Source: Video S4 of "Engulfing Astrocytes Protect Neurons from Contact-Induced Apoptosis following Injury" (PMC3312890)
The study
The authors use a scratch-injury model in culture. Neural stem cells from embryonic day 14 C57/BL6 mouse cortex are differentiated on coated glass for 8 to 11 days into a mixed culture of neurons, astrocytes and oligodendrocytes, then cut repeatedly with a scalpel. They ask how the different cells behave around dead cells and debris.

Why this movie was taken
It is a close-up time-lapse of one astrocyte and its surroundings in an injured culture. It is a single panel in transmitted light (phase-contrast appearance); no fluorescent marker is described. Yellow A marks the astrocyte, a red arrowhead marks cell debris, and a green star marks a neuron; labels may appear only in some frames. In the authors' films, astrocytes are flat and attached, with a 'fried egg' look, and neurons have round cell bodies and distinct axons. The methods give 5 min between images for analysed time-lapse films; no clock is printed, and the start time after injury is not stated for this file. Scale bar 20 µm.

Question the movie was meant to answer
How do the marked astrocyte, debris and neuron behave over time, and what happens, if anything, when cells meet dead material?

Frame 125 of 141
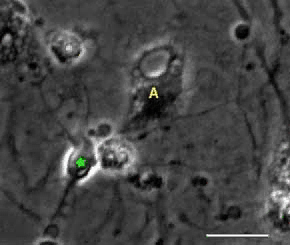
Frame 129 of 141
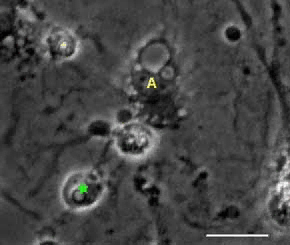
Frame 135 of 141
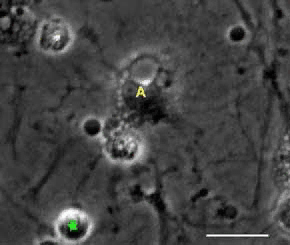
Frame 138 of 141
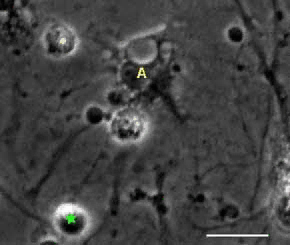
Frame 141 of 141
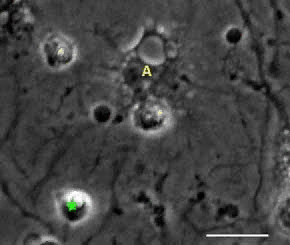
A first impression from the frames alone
A stretched, process-bearing swelling rounds into a dark sphere like the marked debris. Seen: in frame 129 an elongated dark swelling with a process touches the body. By 133 it is a smooth dark sphere about 5 µm across, later resembling the marked sphere of frames 25-46. Inference: the neuron may leave the front of its process on the corpse, where it seals and rounds. Some debris spheres in this culture would then be neurite fragments from cells that tried to move, not apoptotic bodies, so neuron contact would create the material astrocytes collect. The swelling could also belong to another cell.

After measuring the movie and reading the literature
Dying neuron may shed one round fragment
In one filmed event, as a neuron touching a dead cell pulls back, rounds up and dies, a dark piece that may be the front of the neuron stays beside the dead cell and becomes a smooth ball about 5 micrometres across.

The limits come first. This is one event in one film. Of two neuron deaths followed closely, one leaves such a sphere; no clear repeat was found in the four other movies, three of them only sampled. Neuronal origin needs a label, which the film lacks. The available test, a continuous dark bridge from soma to swelling, did not beat control directions.

The shape change itself is real. The starred neuron lies against a bright dead cell until frame 126. At 127 a grey lobe lies between it and the upper side of the corpse. At 128 the soma has moved off and a dark, drawn-out piece remains, with a neck pointing into the neuron's halo and a long process on the far side. It measures 10.1 x 3.2 µm in 128, 6.6 x 4.5 in 129 and 5.6 x 5.0 in 130, then stays roughly 4-5 µm. Rounding takes about ten minutes and ends by 130, earlier than first reported. Two small spheres were already beside the corpse and remain; no separate dark body of this size is detected there in 120-127. It matches the marked debris in size and shape, slightly less dark.

The best reading is a piece of the neuron's front, pinched off as it retracted: 60%. Against it, the lobe at 127 was near background brightness and the swelling dark one frame later, the halo hides the junction, and a streak persists where the neck lay. A process of another cell is the main rival, 25%.

The reader set a neurite fragment against an apoptotic body. The film does not support that contrast: the soma is vacuolated by 127, a bright ball by 131, and does not recover, and the paper says this neuron blebs and dies on contact. Nor does the film show that astrocytes collect such pieces. The marked debris is present from the start, and the new sphere is not engulfed by the end. In S5, the sphere beside the corpse comes from material there before contact.

The paper reports the death, not the fragment; Figs 3, 4 and 5 do not show it. Retracting apoptotic cells are known to leave membrane that rounds into vesicles, and degenerating axons form spheroids of about 4 µm that astrocytes engulf. What remains new is a detail: one larger fragment beside the touched corpse.

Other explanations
1. Process or growth cone of another neuron or glial cell, hidden by the halo, that beads when the neuron leaves: about 25%. For: a long process on the far side persists after rounding, the neck overlaps a persistent streak, and the dark body is not resolved in 127. Against: no separate dark body that size in 120-127, though a halo could mask one.
2. Corpse material pulled out by the neuron, then rounding: about 10%. For: in S5 corpse-side dark material becomes a compact lump when a neuron drags the corpse. Against: both earlier small spheres remain and the corpse keeps its outline.
3. Pre-existing sphere revealed by focus or drift: about 5%. For: slightly raised frame change at 125-128. Against: it is first elongated, then round, while neighbours keep their shape.
4. Piece left by a healthy retracting neuron: unlikely, a variant of the best explanation. Against: vacuolated soma by 127, bright ball by 131 with no recovery to 141.

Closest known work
Nearest opened: PMC12528690 (2025). Retracting apoptotic adherent cells leave substrate-bound membrane that rounds into vesicles of about 2 µm, about 40 per cell, cleared by neighbours. Same: material left on retraction rounds up. Differs: non-neuronal cells in the passages read, many small vesicles; here one 5 µm piece beside a corpse.
PMC3312890 (source, opened): this same death reported; the sphere is not.
PMC5640218 (opened, 2017): degenerating dopamine axons form free spheroids of about 4 µm (1-9 µm) that striatal astrocytes engulf. Differs: toxin, in vivo, fixed tissue.
PMC4490561 (opened, 2015): monocytes shed apoptotic bodies (about 1-4 µm) from beaded protrusions, not seen in neuronal cells.
PMC11581001: abstract only; axonal spheroids and Schwann cells.
What is left as new: one apparent large fragment, left next to the corpse that the neuron had touched. This is a detail of a known process, seen once.

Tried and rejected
Minimum-intensity path test for a soma-to-swelling bridge: did not discriminate, halos dominate. Registration on the top-left ghost and top-right sphere: discordant shifts, used for display only. Possible repeat in S5 frames 36-40: rejected, dark lump at the corpse from frame 10. Origin of the marked debris: not traceable, present as the film opens and spherical by frame 12. Not run: whether the streak at the neck predates the neuron; full tracking of every neuron death in S2, S3 and S5.

